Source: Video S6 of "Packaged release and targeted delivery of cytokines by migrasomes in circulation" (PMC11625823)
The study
The authors ask how migrating cells, mainly mouse monocytes, release cytokines such as TNF-α and IL-6, and whether migrasomes play any part. Migrasomes are large vesicles (about 2 µm) already known to form on retraction fibres at the trailing edge of migrating cells. The work combines imaging in mice with cultured cells.

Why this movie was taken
It is a live-imaging test of blocking secretion in cultured cells. L929 cells (a mouse fibroblast line) stably express TNF-α tagged with GFP, shown in yellow; there is no other marker. Two panels are stacked: top, control cells; bottom, cells treated with 10 µM BAPTA-AM, a cell-permeant calcium chelator used to block calcium-dependent exocytosis. One frame every 15 min, 21 frames, with the printed clock (HH:MM) running from 00:00 to 05:00. Scale bar 20 µm in each panel.

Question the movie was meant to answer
Where is TNF-α-GFP found in and around cells over several hours, and does its amount or distribution differ when calcium is chelated?

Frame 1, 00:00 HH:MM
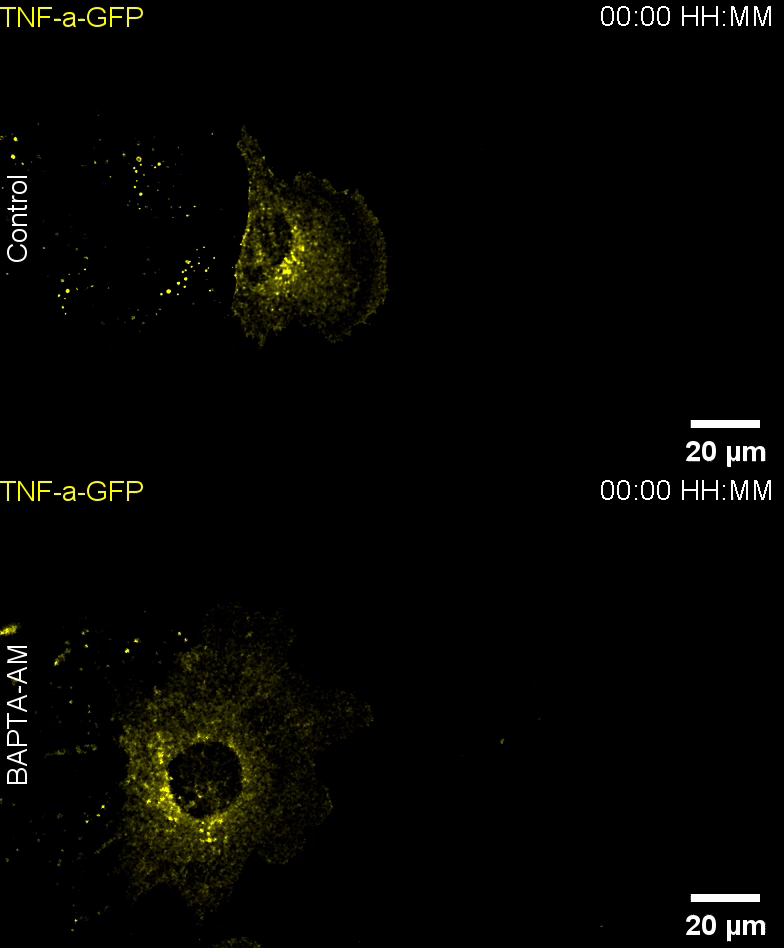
Fibroblasts make TNF-α as a transmembrane protein, which in other cells travels from the ER through the Golgi and often recycling endosomes to the surface, where proteases can shed it. A crawling cell also leaves retraction fibres behind it, and migrasomes can swell on them. The experiment asks whether TNF-α-GFP carriers are delivered to these rear structures and left behind, and whether that needs calcium, which normally triggers regulated vesicle fusion and which BAPTA buffers.

The control fibroblast is already polarised, with a broad curved front and a concave, drawn-in rear. Its TNF-α-GFP is excluded from the nucleus, as expected for a membrane cargo, and concentrates in puncta beside the nucleus on the side facing the front, probably Golgi or endosomes. Many bright, round TNF-α-GFP spots lie on the ground behind it, some about migrasome-sized, so it has probably deposited them while migrating. Without a membrane marker, their identity is inferred.

The BAPTA-treated fibroblast is larger and flatter, with several lobes and a less distinct front. Its brightest puncta hug the nucleus, mostly on the rear side, while fainter spots and fibre-like streaks trail behind. These remnants may predate treatment, so the deposits made from now on are the better test.

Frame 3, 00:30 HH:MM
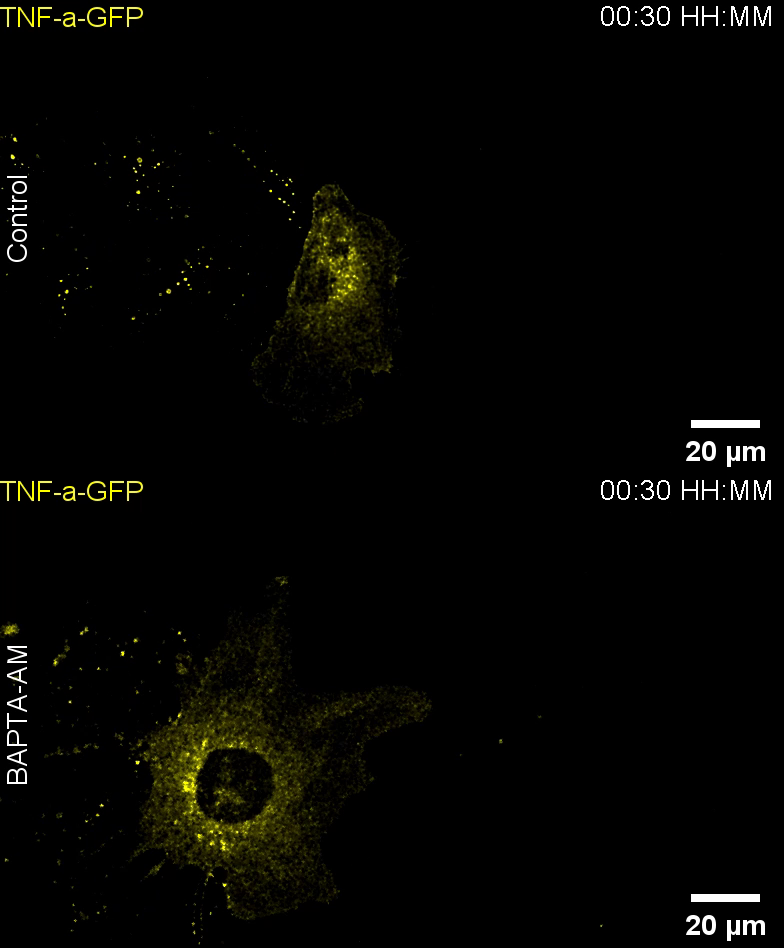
The control fibroblast is now caught leaving TNF-α-GFP behind, which supports the earlier inference that it laid the spots itself. It first extends a lobe sideways while its rear pulls into a fibre rich in TNF-α-GFP. By 00:30 the lobe has withdrawn, and rows of discrete round spots mark the vacated ground. TNF-α-GFP membrane is probably drawn into retraction fibres and then gathered in swellings such as migrasomes, though fibre breakage could also leave beads. Older spots stay in place, as expected for anchored remnants. The cell now spreads a thin, TNF-α-poor lamella on its opposite flank; one lamella does not show whether it is turning or only exploring sideways. Its main internal pool stays beside the nucleus.

The BAPTA-treated fibroblast still moves, but its nucleus advances only about half as far, roughly 8 µm. It extends two arms and withdraws its rear, leaving thin fibres and a few new puncta. Retraction and some deposition therefore persist, while its bright pool remains perinuclear. Lower deposition could simply reflect slower travel.

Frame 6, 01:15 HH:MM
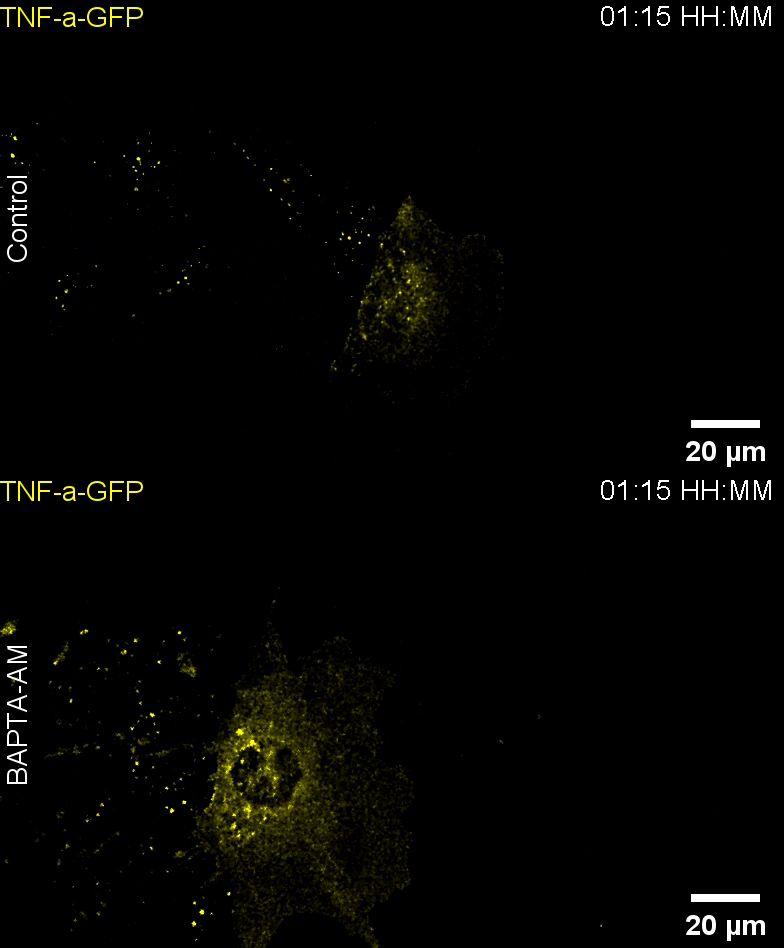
The control fibroblast travels forward while its flank lamella proves transient. By 00:45 that lamella has drawn back to a small knob, and a thin TNF-α-GFP fibre with a swollen tip stands beside it. The fibre reaches about 13 µm beyond the lamella's edge at 00:30, so it was either left by a further, unseen spread or newly extended. A TNF-α-poor lamella then spreads ahead of the nucleus. As the rear corner pulls in, a fresh cluster of round spots appears by 01:00 on ground the cell has just vacated and persists at 01:15, so deposition again accompanies rear retraction. The cell's dimming cannot be read as secretion, because focus shifts between nuclear level and substrate.

The BAPTA-treated fibroblast consolidates its arms into one broad front, and its nucleus again advances about half as far, roughly 10 versus 20 µm. Its withdrawing rear leaves about two dozen bright new puncta, while a strong pool remains beside the nucleus. Chelation has therefore not abolished deposition here; calcium-independent delivery, incomplete buffering or cargo already at the rear membrane could explain this.

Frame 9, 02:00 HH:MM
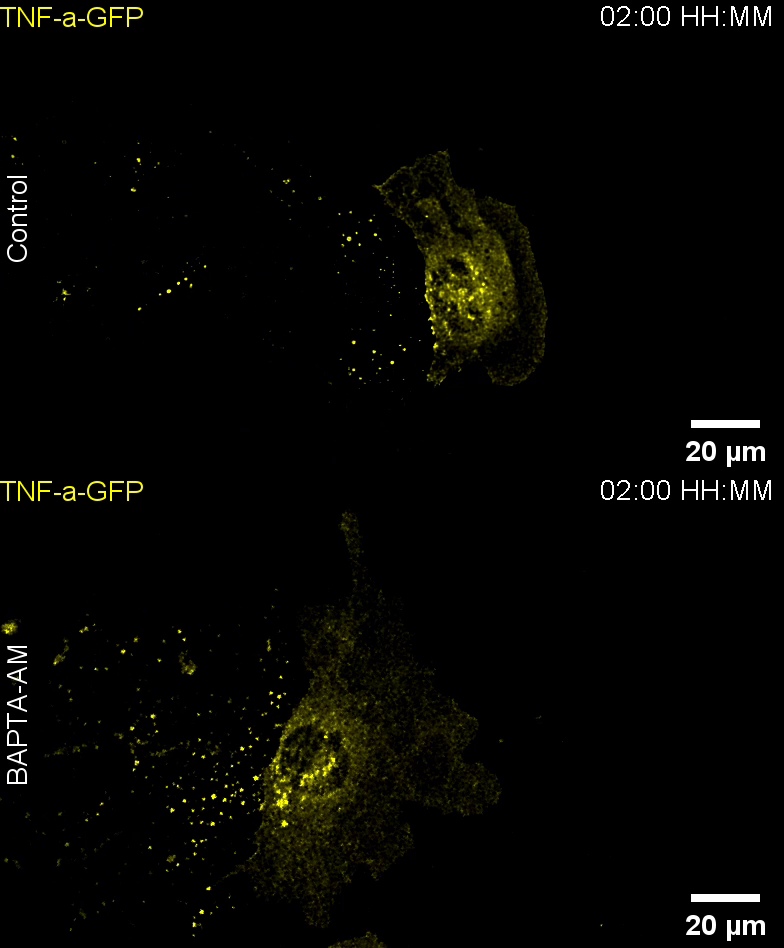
The control fibroblast shows how a retracting rear becomes a deposit. By 01:30 its trailing corner has narrowed into short fibres ending in bright TNF-α-GFP swellings. Once the cell advances, these stay behind as separate round spots, still there at 02:00, which strengthens the retraction-fibre, migrasome-like reading. Smaller, dimmer spots remain where the straighter rear edge passed, so concentrated retraction at a corner may gather more cargo. Flank lamellae come and go before a broad TNF-α-poor front forms.

The BAPTA-treated fibroblast now leaves dozens of bright puncta just behind its nucleus, at least as many as the control, so the low output of the first half hour has not lasted. Its visible trail holds more than twice as many spots as the control's. Its nucleus moves faster than before, roughly 14 µm, against about 18 µm for the control's rear, and its strong perinuclear pool persists beside the new deposits. Calcium may be needed after delivery rather than for it: in other L929 work, BAPTA-AM increased the vesicles inside migrasomes, as expected if carriers arrive but fuse less (PMC11291916). Incomplete buffering, or different expression in two single cells, could also explain the contrast.

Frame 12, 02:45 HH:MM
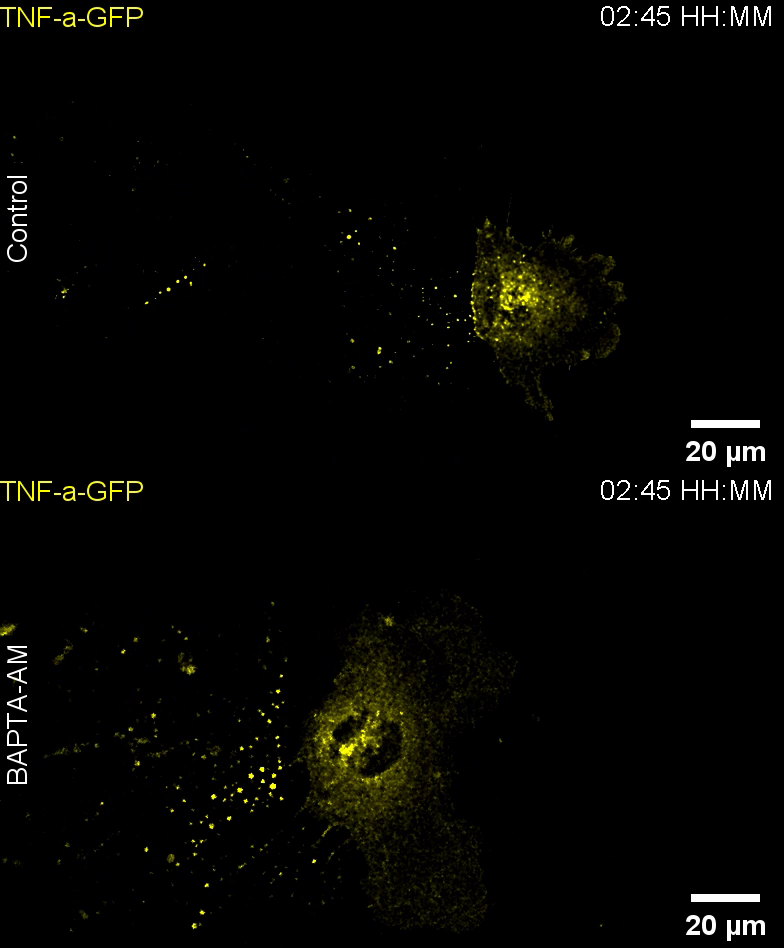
The control fibroblast now deposits along a straight rear margin, with no visibly drawn-out corner. TNF-α-GFP puncta that studded this margin at 02:00 sit at or just behind it by 02:15, and scattered, mostly small spots remain as the cell moves on. Short fibres may still be involved, because TNF-α-poor ones would be invisible here: in a companion movie with a membrane label, L929 cells carry dense retraction fibres along the whole rear, most with little TNF-α. The withdrawing side lobe leaves little, so a visible deposit probably needs local cargo enrichment as well as retraction. Lamellae appear on opposite flanks in turn before several small lobes form at the front and the margin is studded again.

The BAPTA-treated fibroblast now keeps pace, its nucleus advancing about 17 µm against 15 µm. Its rear leaves bright puncta by 02:30 and draws out several long TNF-α-GFP fibres at the rear flank, which are partly lost from view by 02:45. The last strip vacated behind the nucleus is nearly bare. Some rear-side puncta I called perinuclear were probably already at the rear edge, because similar spots remain nearby. Deposition may be intermittent; one sparse interval does not demonstrate a calcium requirement.

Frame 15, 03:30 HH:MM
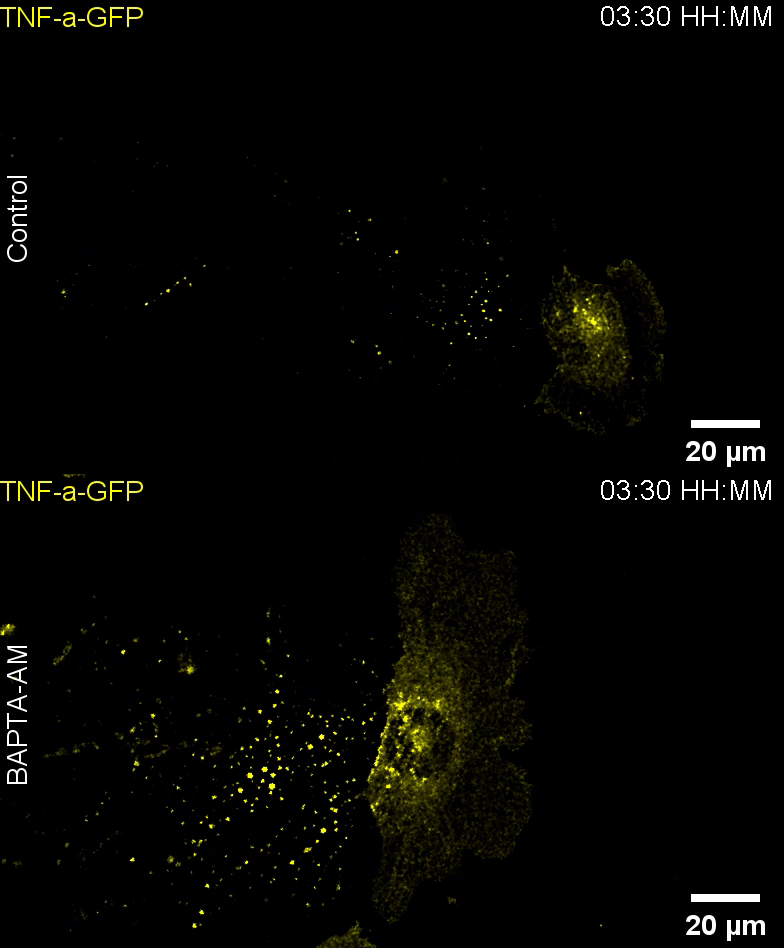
Both fibroblasts now turn a studded rear into a trail, so cargo at the rear predicts where deposits will lie. The control's rear advances about 20 µm, and the puncta that lined it at 02:45 give way to a cluster of round spots on that ground. The next strip, about 10 µm wide, is nearly bare, so output follows how much TNF-α-GFP the margin carries. Flank lobes extend and collapse in turn, leaving almost nothing, before a TNF-α-poor crescent spreads at the front.

The BAPTA-treated cell moves almost as far and lays dozens of new puncta, more than the control here. The long rear-flank fibres seen earlier are replaced by 03:00 by discrete round spots along the same paths, the clearest sign yet that fibres become deposits, by swelling, filling or breaking into beads. Spots also appear in the strip I called bare. Most older spots nearby changed little, so focus explains only part of this, and fibre swellings may have filled later. By 03:30 its rear edge is lined with bright puncta, probably the next deposits, while a broad TNF-α-poor lamella leads. Chelation is not visibly stopping rear delivery in this cell, but incomplete buffering or higher expression remain possible.

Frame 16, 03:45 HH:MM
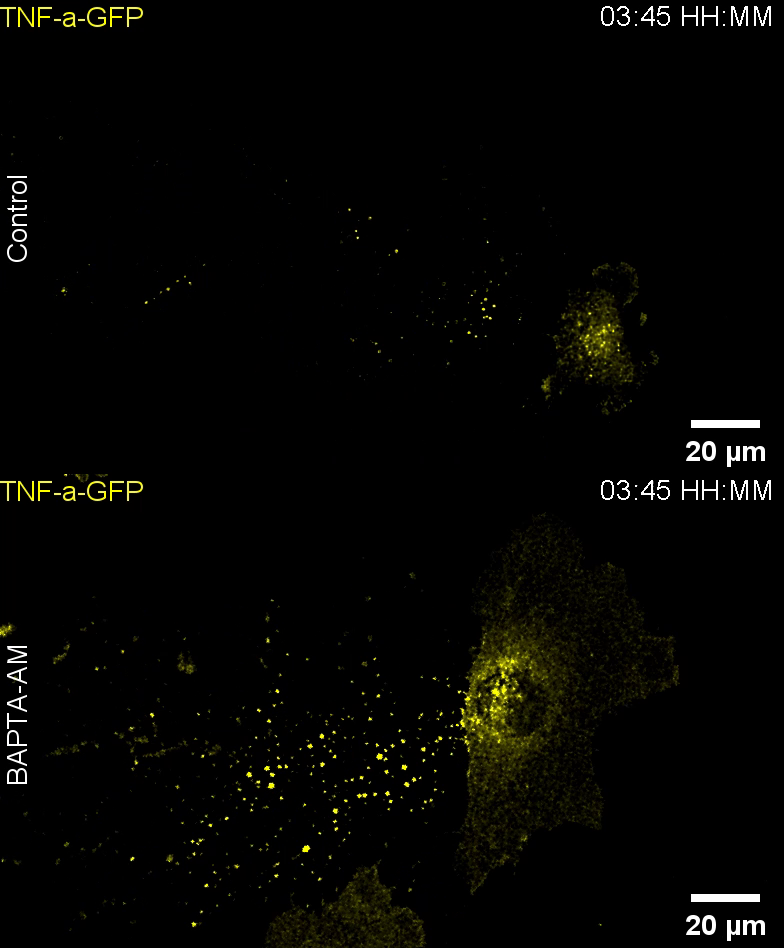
The BAPTA-treated fibroblast's nucleus is about 27 µm further on in this one 15 min step, against roughly 5 µm in earlier steps, and its trail extends with it. The older spots stay fixed, so the cell has truly moved. Its speed is less certain: older spots also dim by about a third at once, and a neighbour suddenly spreads a large TNF-α-poor lamella toward older deposits, so a gap in this recording cannot be excluded.

The puncta-lined rear margin has moved on, leaving dozens of round TNF-α-GFP spots on the ground just vacated, as predicted. They lie mainly behind the nucleus, while its flanks vacate almost bare ground. Deposition therefore probably depends on cargo concentrated at the central rear, beside the perinuclear pool, and short fibres now bridge that margin to fresh spots. Chelation is not preventing release of TNF-α-GFP membrane here.

The control fibroblast contracts instead. Its leading crescent shrinks to patches, its rear gains only about 4 µm, and few new spots appear, though one rear corner narrows to a bright swelling. The contrast this interval probably reflects travel more than calcium.

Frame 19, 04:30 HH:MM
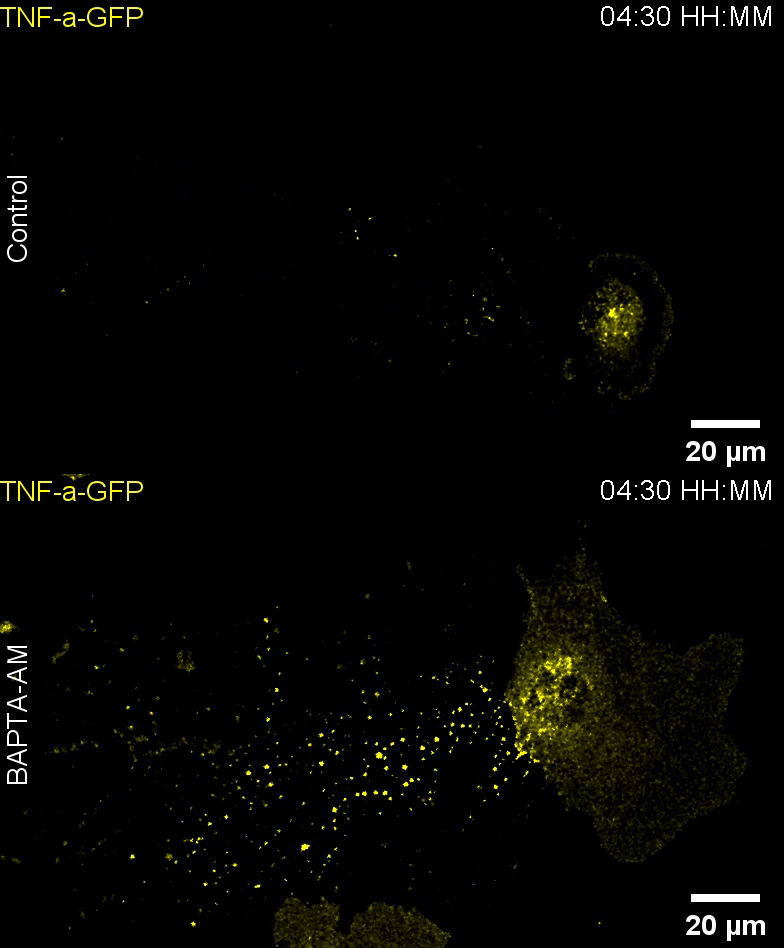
The BAPTA-treated fibroblast falls back to the pace it kept before its jump, its nucleus gaining about 14 µm in 45 min, yet it keeps depositing, so its heavy output does not require fast travel. It turns obliquely, spreading a broad TNF-α-poor lamella while its flank lobes pull in. By 04:15 the retreating rear flank trails thin fibres. By 04:30 rows of discrete TNF-α-GFP spots extend from that edge, aligned like the fibres, beside a newly bright cluster at the margin. This revises my central-rear emphasis: the deposition site seems to shift as the rear is redefined, and retraction fibres probably carry cargo out from it. A rich pool remains around the nucleus.

The control fibroblast nearly stalls: its lobes collapse, its body narrows by 04:15, then a thin crescent spreads again. It leaves few new spots, and the bright rear swelling seen at 03:45 leaves no comparable deposit. Its older spots also look dimmer, possibly through focus drift, bleaching or loss of contents, so fading is not proof of TNF-α release.

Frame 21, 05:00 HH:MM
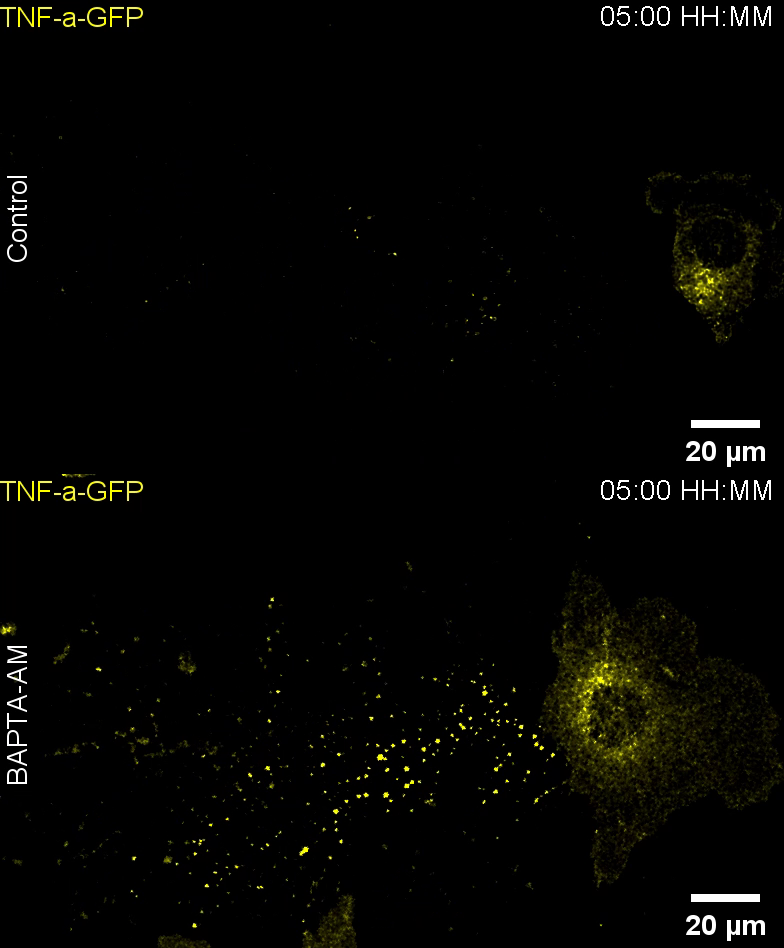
The BAPTA-treated fibroblast converts the bright cluster at its rear margin into new deposits. As its nucleus advances about 15 µm, mostly by 04:45, a line of round TNF-α-GFP spots lies just outside the retreating edge and persists at 05:00. Its perinuclear pool becomes a finer ring and the new rear margin carries few bright puncta, so deposition may pause. Too few new spots appear to account for all the coarse puncta it lost, so relocation inward or a focus change is likely. Its flank lobe narrows, leaving little, as TNF-α-poor lamellae spread forward.

The control fibroblast resumes fast, oblique travel of roughly 30 µm, its bright pool stretching behind the nucleus, yet it leaves only a few faint spots. This weakens my earlier view that travel explains the contrast; cargo at the rear matters more. In these two cells, chelation never visibly stopped TNF-α-GFP deposition, though this does not measure soluble cytokine secretion.

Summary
Migrating fibroblasts leave TNF-α-GFP on the substrate as they pull in their rear. Cargo gathers at the rear margin or in retraction fibres, then remains as fixed round spots, probably migrasomes or migrasome-like remnants, while lamellae stay TNF-α-poor.

The control starts with an older trail (00:00) and deposits from retracting corners (to 01:30), then from a studded rear margin (to 03:30). It contracts and stalls at 03:45–04:30, then moves fast by 05:00, leaving little. Its trail fades throughout.

The BAPTA-treated cell begins slower but keeps pace by 02:45. It leaves dozens of puncta by 02:00, and its densest trail builds from 02:45 to 05:00, partly from a puncta-lined margin and partly as long fibres give way to rows of spots. It appears to jump about 27 µm at 03:45, possibly across a recording gap. Its strong perinuclear pool becomes a finer ring at 05:00. Chelation did not visibly prevent migration or deposition in this cell.

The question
TNF-α-GFP lies around the nucleus, at the rear margin, in retraction fibres and in spots left behind; it is sparse in lamellae. The trails differ: at 05:00 about 220 bright spots remain behind the BAPTA-treated cell and fewer than 20 behind the control. Both more deposition and slower fading contribute. This fits cargo reaching migrasomes but being retained when calcium-dependent fusion is blocked. In other L929 work, BAPTA-AM increased the vesicles inside migrasomes (PMC11291916). The release step itself is not seen here.

The movie answers location clearly, apart from identifying migrasomes, and the calcium question only partly. One main cell per condition, unknown expression, bleaching, focus shifts and no membrane marker or soluble TNF-α measurement prevent a firm conclusion about secretion.

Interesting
1. Spots laid at 01:15–02:30 keep about 45% of their signal after an hour in the control but about 80% under BAPTA. Remnants may release TNF-α in a calcium-dependent way after detachment; in a companion movie, a purified migrasome in calcium loses about half its TNF-α signal in 46 min while its membrane label holds. Confidence is low to moderate: spots laid at 02:45–03:30 fade about equally in both cells, after a one-step BAPTA drop at 03:45, and control focus varies. Track age-matched spots in z-stacks with a membrane marker and a non-secreted GFP control, and measure released TNF-α.

2. Rear margins leave cargo, but collapsing lobes leave almost bare ground. Cells may sort TNF-α carriers to the rear before retraction; in other L929 work, migration sends secretory carriers rearward and Myosin-5a moves them into migrasomes (PMC11291916). Confidence is moderate, as this recurred in both cells. Image carriers every few seconds with and without Myosin-5a.

3. A neighbour extends a lamella toward the BAPTA trail at 03:45, draws back by 04:00, returns at 04:30–04:45 and recedes again by 05:00. It may be sensing or collecting deposits, but chance exploration is equally plausible; confidence is low. Compare neighbours meeting TNF-α-rich and TNF-α-null trails, with labelled deposits to detect uptake.

